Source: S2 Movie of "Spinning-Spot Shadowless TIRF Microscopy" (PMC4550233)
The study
The authors build a TIRF microscope in which mirrors spin the laser spot in a circle to even out illumination, and which can switch imaging mode and laser from frame to frame. They test it on beads and cultured cells.

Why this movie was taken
To demonstrate three interleaved modes on live human HEK 293A cells expressing EGFP-Orai1 (a plasma membrane calcium channel protein) and mCherry-STIM1 (an ER membrane protein that senses ER calcium). Thapsigargin, which blocks the SERCA pump and so empties ER calcium stores, is added shortly after the start. Top left: Orai, TIRF (only a thin layer next to the coverslip). Top right: STIM, TIRF. Bottom left: STIM, skimming plane (SP; reaches deeper into the cell). Bottom right: overlay; the frame labels give red = Orai TIRF, green = STIM SP, blue = STIM TIRF (the caption lists different colours). Each panel is 81 x 61 µm. Exposures are 100 ms per mode in the caption but 500 ms in the text; frame interval not stated, no clock.

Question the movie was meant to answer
Does the distribution of Orai and STIM, near the membrane and deeper, change after thapsigargin, and if so how?

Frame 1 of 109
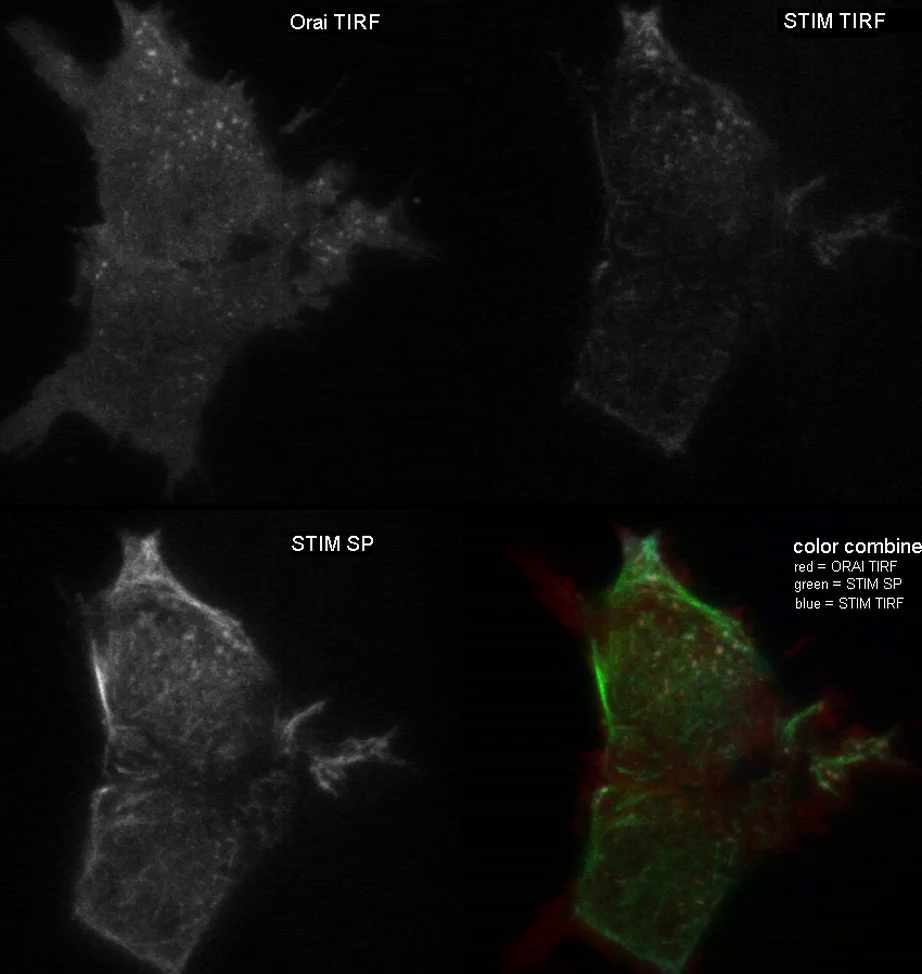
These HEK cells, apparently two main ones pressed together, carry both halves of store-operated calcium entry. Orai1 forms the calcium channel in the plasma membrane; STIM1 spans the ER membrane, with a calcium-sensing domain in the lumen. Other work shows that when the store empties, STIM1 loses its calcium, oligomerizes and collects where ER lies within tens of nanometres of the plasma membrane, trapping and opening Orai1 there so that entering calcium can refill the store. Thapsigargin will block SERCA, letting the ER's leak drain it without receptor signalling.

For now the cells look mostly at rest. Orai1 spreads across the whole adherent membrane, out into thin protrusions where STIM1 is scarce, as expected if little ER reaches them. STIM1 is dim in TIRF but much clearer in the deeper skimming plane, as fine strands and bundles along cell margins, so much of it probably lies in ER beyond the TIRF layer. The strands fit ER drawn along microtubules, which resting STIM1 is known to track through EB1.

The rest is incomplete: the upper cell already has spots of Orai1 and STIM1, some overlapping. These may be pre-existing ER–plasma membrane contacts, perhaps promoted by overexpression or partial store loss; Orai1-only spots could be vesicles.

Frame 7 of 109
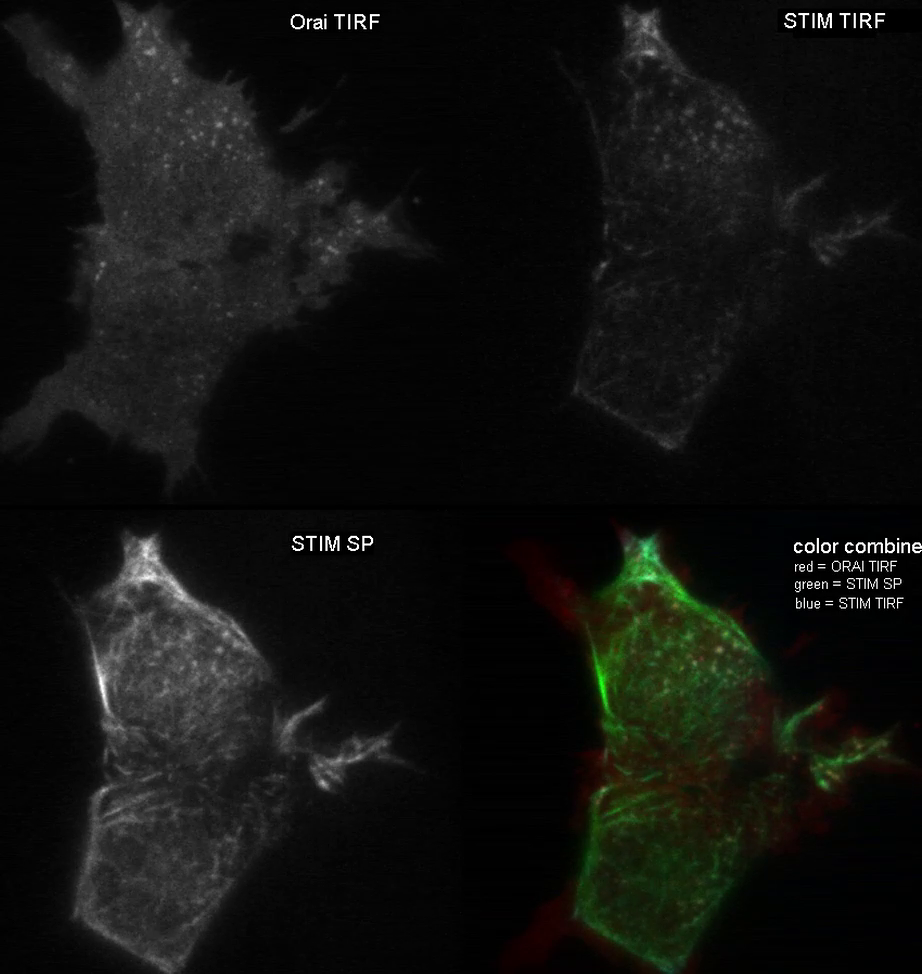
STIM1 has not clearly begun to redistribute, so both cells still look near rest. In TIRF, STIM1 brightens by about a tenth in both cells alike, and the upper cell keeps much the same spots in much the same places and numbers. These are probably existing ER–plasma membrane contacts. Orai1 keeps its even spread, its brightness and its own spots. A STIM1 rise shared by both cells, with no new sites in the upper cell and no change in Orai1, is more likely an imaging change or a small shift in ER height than STIM1 oligomerizing and gathering at the membrane. The addition of thapsigargin is not marked.

Most STIM1 is still in the deeper network. Its strands persist, look crisper and shift position, notably beside the border between the cells, as expected of ER still moving along microtubules. The skimming-plane signal brightens by about a fifth, again in both cells, which fits the same shared change. The lower cell shows few clear STIM1 spots.

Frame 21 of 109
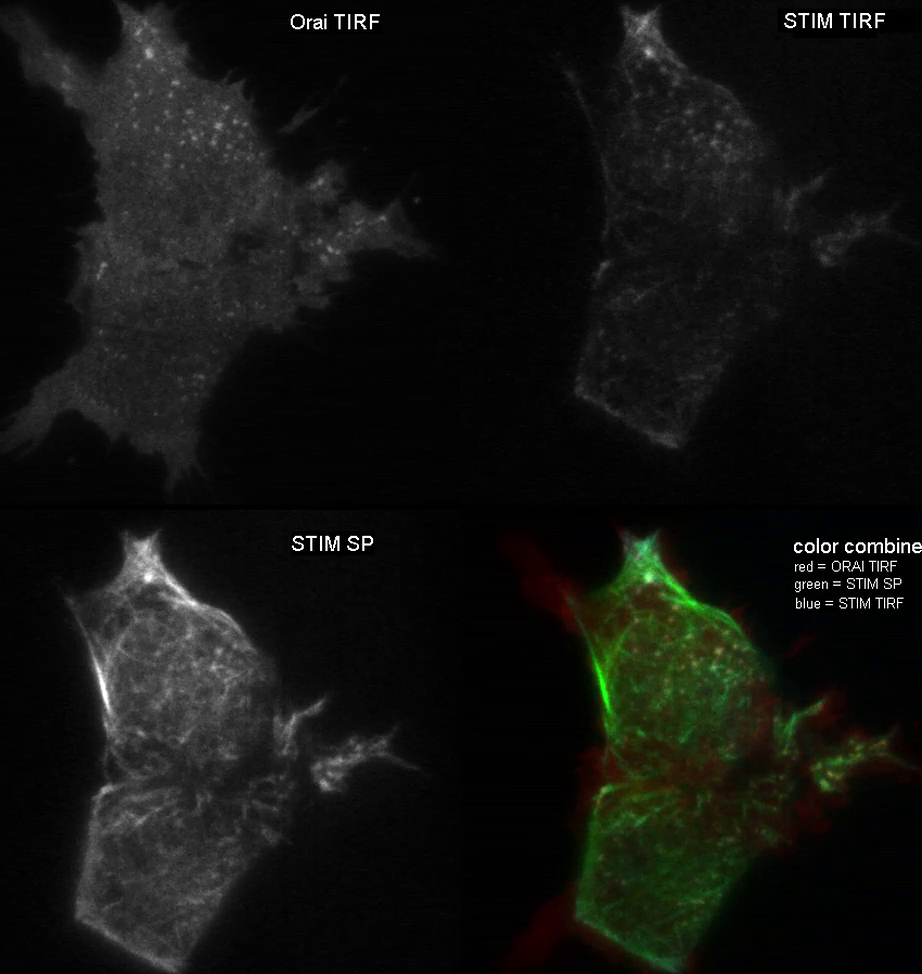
The cells still look at rest: STIM1 has not built up at the plasma membrane. In TIRF, the upper cell's STIM1 spots are no brighter overall and keep much the same number and places, with the strongest near the outer margin, as expected of standing ER–plasma membrane contacts. Orai1 still covers the whole footprint. It ends about a tenth brighter in both cells, spots and surroundings together, so its slightly bolder spots, several matching STIM1, probably do not mean that more channels are being trapped.

One local change does persist: at the base of the upper cell's narrow extension, a compact STIM1 spot brightens in both TIRF and the deeper plane, with an Orai1 spot there too. It is probably an ER–plasma membrane contact recruiting both proteins, although one site cannot show store depletion.

Meanwhile the deeper STIM1 network keeps remodelling. Strands realign along the cell border, and long curved ones appear in the upper cell. Most STIM1 therefore still seems to lie in mobile, probably microtubule-associated ER, as expected while stores remain largely filled.

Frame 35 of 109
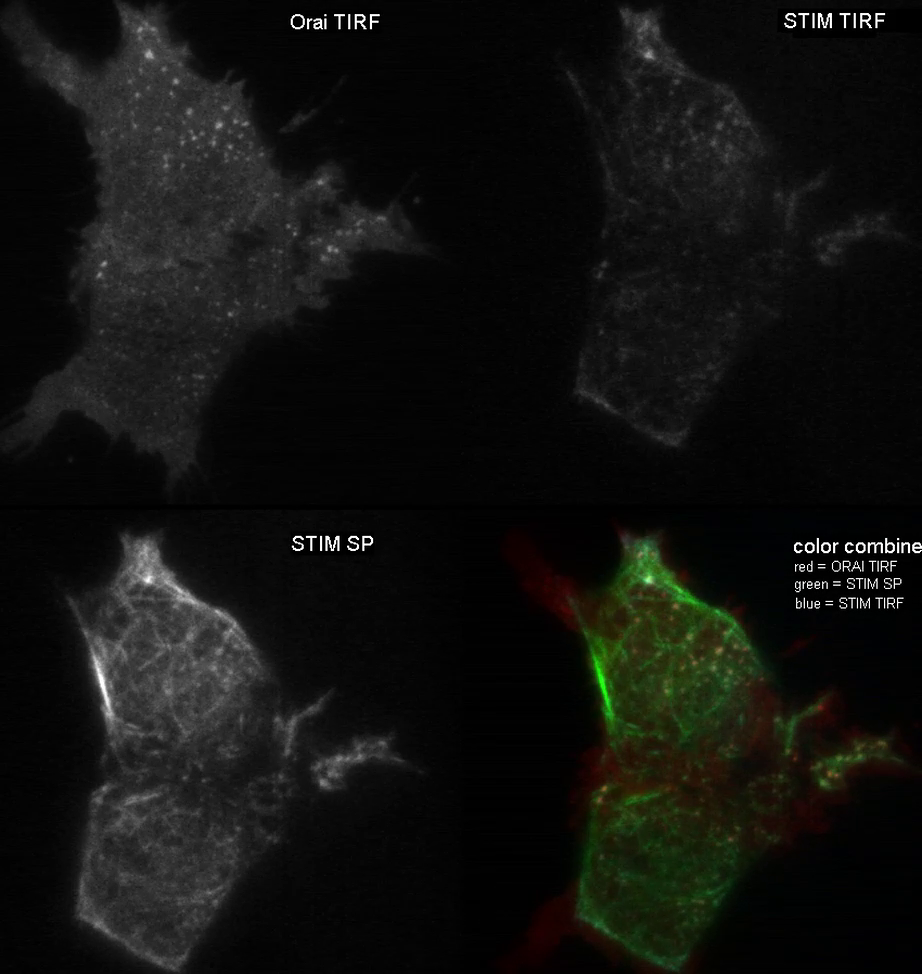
The first hint of channel trapping appears in the lower cell: Orai1 gathers into more fine spots there while STIM1 shows no matching build-up at the membrane. Clear Orai1 spots increase by more than half, mostly in the second half of the interval. Sites of new spots already held slightly more STIM1 than their surroundings, so a little active STIM1 at existing contacts may be capturing channels, although drug action cannot be told from a local fluctuation yet. In the upper cell, Orai1's brighter spots last in much the same places, and several outshine the STIM1 beneath them. STIM1 in TIRF is level or slightly dimmer, perhaps partly from bleaching.

In the deeper ER, the upper cell's STIM1 resolves from a dense mat into a more open mesh of curved and branching strands, probably ER tubules being pulled, joined and slid along microtubules. Near the border, the fan of strands in the lower cell thins early in the interval, leaving shorter pieces and fainter signal, while the marginal bundle of the upper cell persists. Loosening of STIM1 from growing microtubule ends could cause such thinning, but in another cell type STIM1 still interacts with EB1 after thapsigargin (PMC8602801), and ordinary remodelling explains it as well. The paired spot at the base of the extension remains, consistent with a stable contact.

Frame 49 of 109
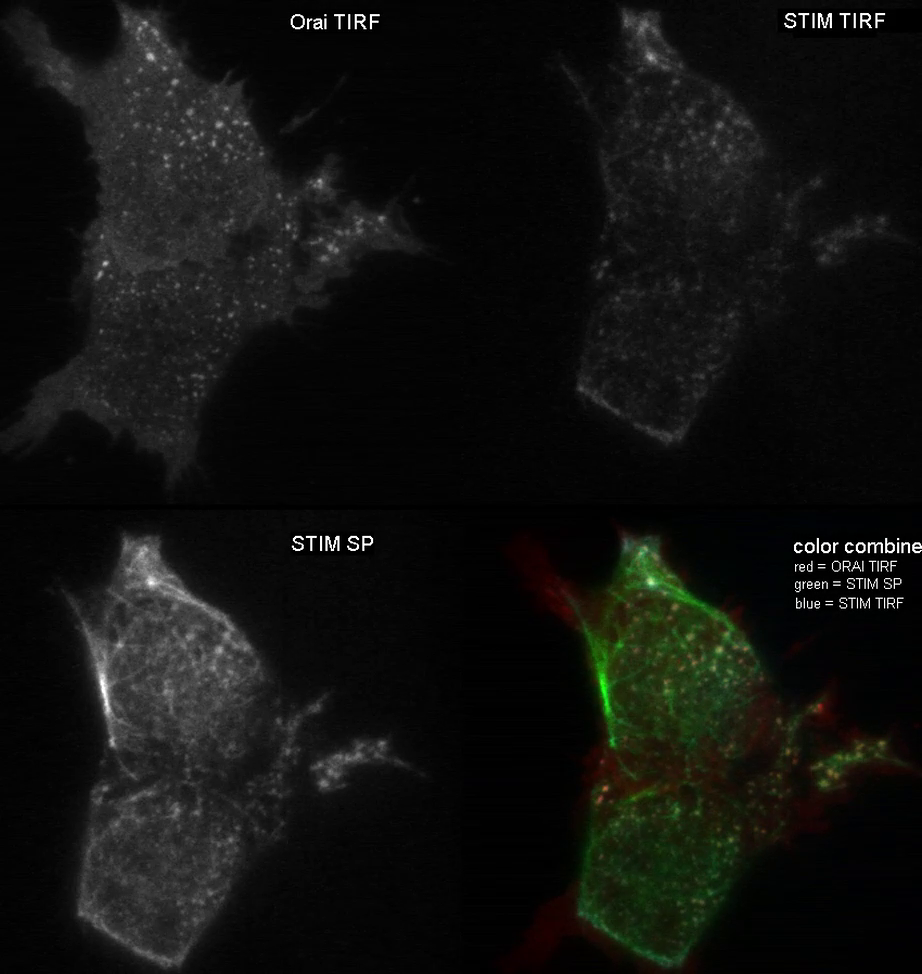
The store-depletion response now appears to be under way: STIM1 is gathering at ER-plasma membrane contacts and Orai1 is collecting with it, in both cells. In TIRF, STIM1 changes from faint mottling to discrete spots, strongest along the upper cell's outer flank. Orai1 spots brighten there and continue to multiply across the lower cell, by about three quarters, many matching STIM1 in the overlay. The build-up is gradual and clearest in the second half of the interval. Orai1 between the spots looks somewhat dimmer, especially in the lower cell, consistent with diffusing channels being trapped, though bleaching could contribute.

Orai1 appears to be ahead of STIM1. Its spots had already begun to multiply in the lower cell before STIM1 built up at the same sites, so a small amount of activated STIM1, perhaps already at contacts, may be enough to start trapping channels before the bulk of STIM1 arrives.

In the deeper plane, much of the upper cell's mesh gives way to spots, and the strand in the small side process breaks into beads. STIM1 is probably leaving its microtubule-tracking state as it oligomerizes. The change is partial: the marginal bundles persist, one splaying into finer strands. The strand thinning noted earlier now fits early depletion better.

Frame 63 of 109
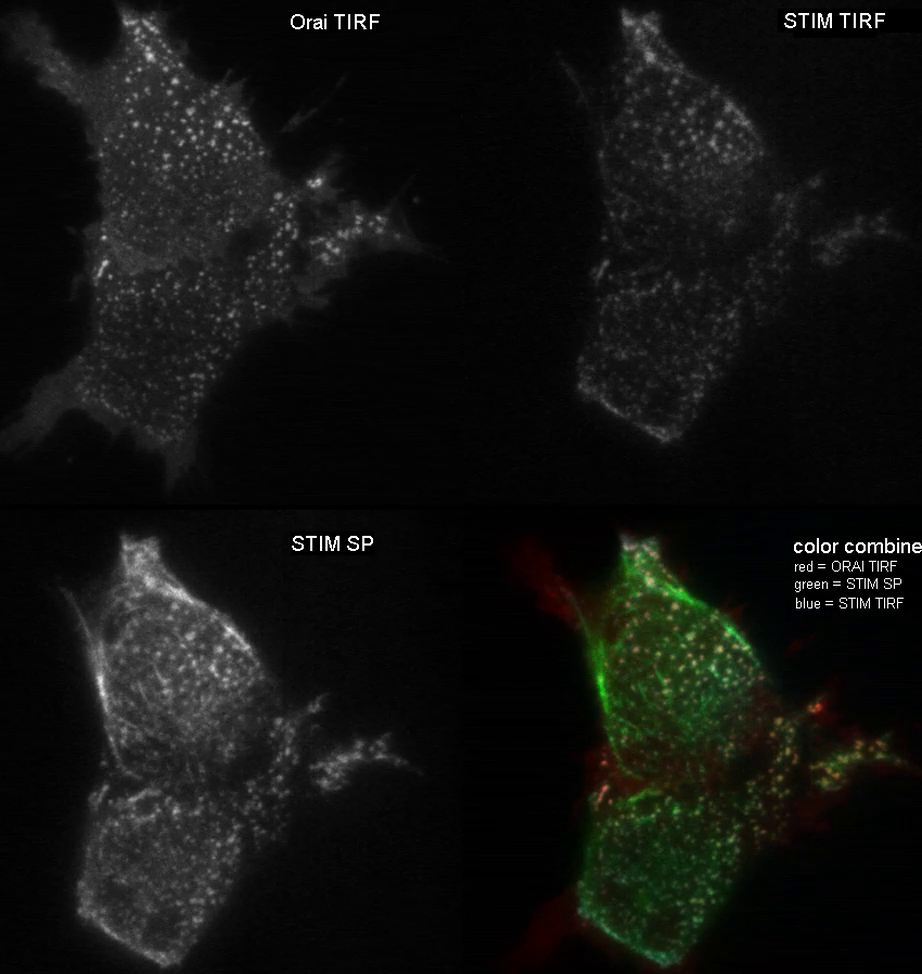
Both cells are moving further into the store-depleted state, with STIM1 and Orai1 concentrating at shared ER-plasma membrane contacts. In TIRF, STIM1 spots brighten steadily along the upper cell's outer flank and sharpen across the lower cell. Orai1 spots brighten and multiply alongside them, many near their earlier positions, so existing contacts are probably enlarging while new ones form. Orai1 remains smoother in the upper cell near the border, where STIM1 spots are sparse, as expected if STIM1 sets where channels are trapped. In the side process, Orai1 gathers along STIM1 that was already there, although STIM1 barely brightens. Channels can therefore concentrate on resident STIM1 without much new STIM1 arriving.

In the deeper plane, the upper cell's mesh shortens into rods and then largely into spots matching those in TIRF, and its inner marginal bundle fades and loosens. STIM1 is probably still leaving microtubule-associated ER, though strands persist and the outer margin brightens, so redistribution is incomplete.

At the base of the extension, STIM1 dims by about a quarter in both planes late in the interval, yet the spot keeps its place and its Orai1 brightens. The contact probably persists while the amount of STIM1 in it fluctuates.

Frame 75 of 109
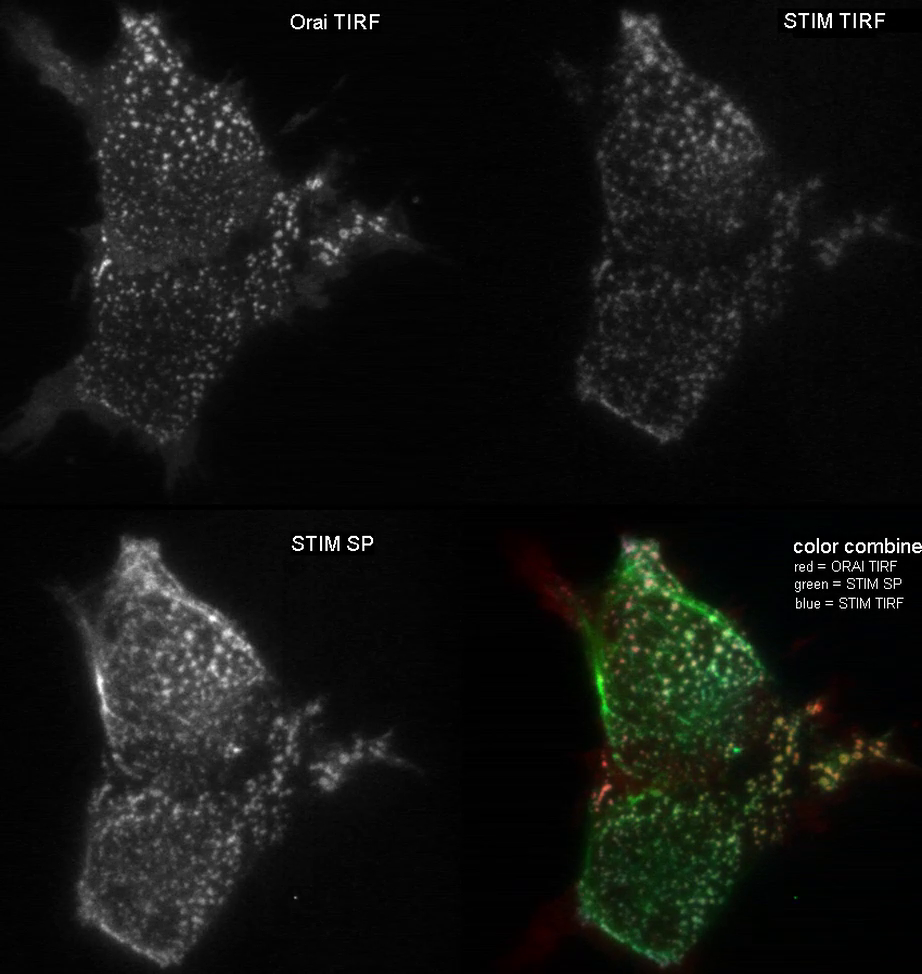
The store-depletion response now spreads into the part of the upper cell that had lagged, while established ER-plasma membrane contacts grow. Near the cell border, the previously smooth Orai1 gradually breaks into fine spots as STIM1 spots appear there in TIRF, which supports the idea that STIM1 sets where channels are trapped. Elsewhere, both proteins' spots mostly stay in place and become larger and brighter, so contacts are probably widening or fusing with neighbours. Some Orai1 spots in the side process look ring-like, perhaps because STIM1-bound channels occupy a contact's rim.

The upper cell's protrusion beside the inner marginal bundle also starts to respond. The thin STIM1 strand that ran into it breaks up into faint fragments, and a few Orai1 spots begin to show beside them. STIM1 in ER already present there is probably passing directly into new contacts.

Orai1 dims between spots, and only slightly in the outermost protrusions, where STIM1 is scarce. Because its total across the footprint does not fall, channels are probably being gathered into spots rather than lost to bleaching.

In the deeper plane, STIM1 loses most of the upper cell's remaining interior strands, and the outer margin becomes more beaded. The inner marginal bundle loses its loosened fan but keeps a bright core, which even regains some brightness by the end. STIM1 is therefore still passing from strand-like ER into contacts, with a residue along the margins.

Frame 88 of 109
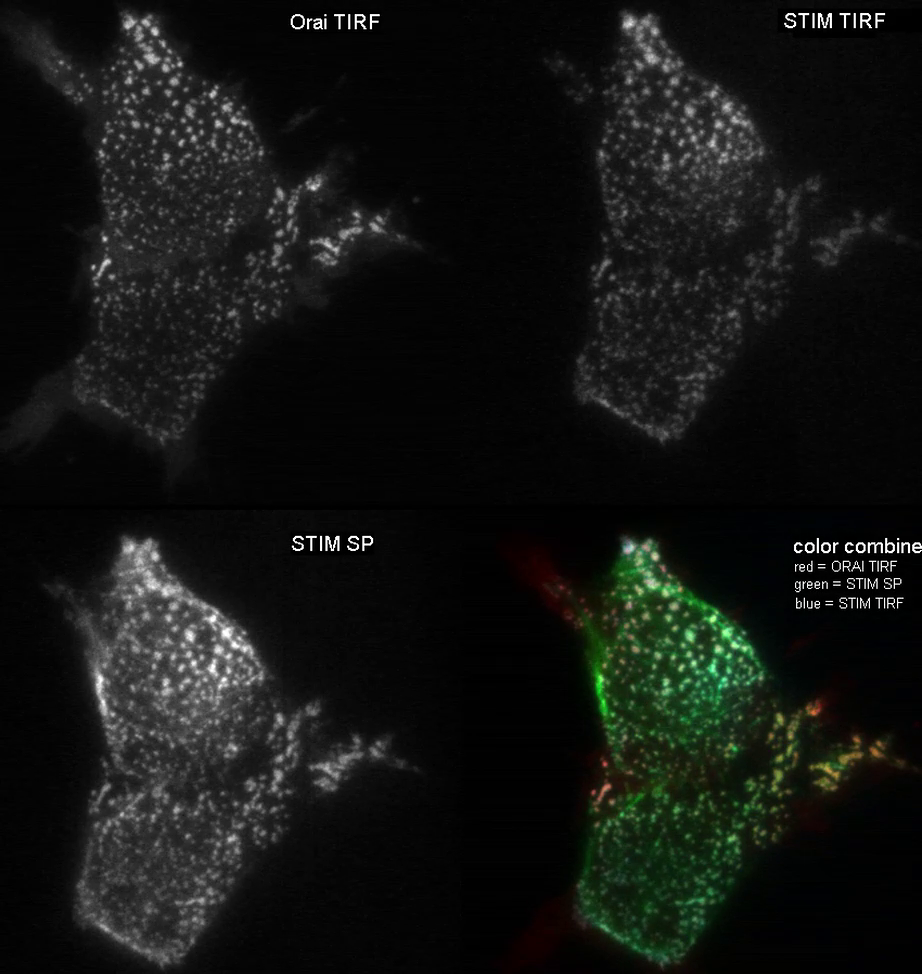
The store-depletion response matures in the upper cell's protrusion beside the inner marginal bundle. The STIM1 fragments left there by its former strand sharpen into distinct spots in TIRF, and Orai1 gathers into matching spots. The ER already running into the protrusion has probably turned into a string of plasma membrane contacts. Channels in outlying membrane can therefore be trapped locally, as well as by diffusing inward.

In established areas, contacts consolidate. STIM1 spots gain by about two fifths along the upper cell's outer flank, while in the lower cell they level off, so the two cells are nearing completion at different times. In the side process the Orai1 spots and rings become elongated, winding patches, with STIM1 changing similarly, which favours neighbouring contacts merging or widening. Flank Orai1 spots gain only about a tenth, while Orai1 between them and in the outer protrusions dims. Total Orai1 holds steady, so the supply of free channels is probably running down.

In the deeper plane, STIM1 loses the curved strand near the cell border, and the outer margin becomes more beaded. The inner bundle stays about as bright, so redistribution is nearing completion but unfinished.

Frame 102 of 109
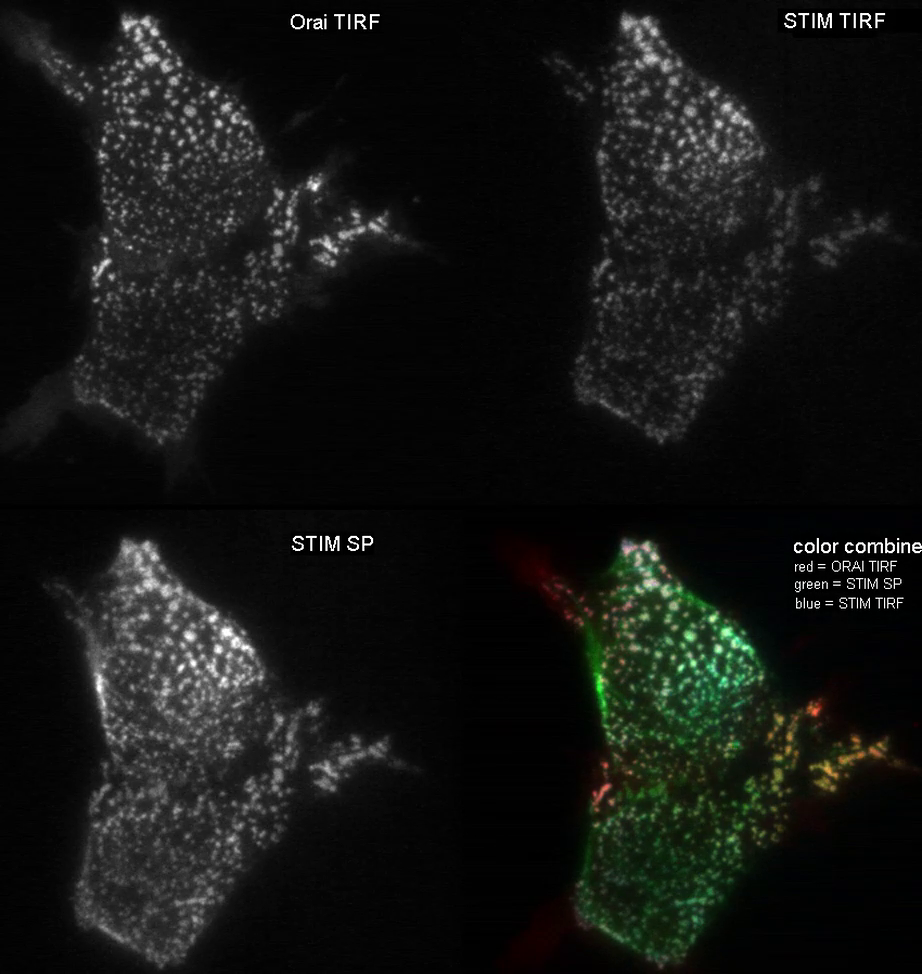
The store-depletion response is settling into a nearly steady state, with STIM1 and Orai1 still paired at ER-plasma membrane contacts. Most spots keep their places. The lower cell hardly changes. Along the upper cell's outer flank some spots become larger and rounder while their number stays the same, so contacts are probably still widening or merging. No dispersal is visible, as expected if blocked SERCA prevents refilling, although this movie does not measure calcium.

In the upper cell's protrusion, the young STIM1 and Orai1 spots gain nearly half in contrast and some lengthen, so this late region is following the established ones. Orai1 in the outermost protrusions dims further although the membrane there does not retract and total Orai1 does not fall, which fits channels draining toward the contacts. Smooth Orai1 nevertheless persists there, where STIM1 remains scarce: some channels stay uncaptured, and local access to STIM1 probably limits trapping.

In the deeper plane, STIM1 along the upper cell's outer margin loses more of its strand-like signal, leaving mainly spots with a thin line. The inner bundle keeps its brightness and length, perhaps as ER held away from the adherent membrane.

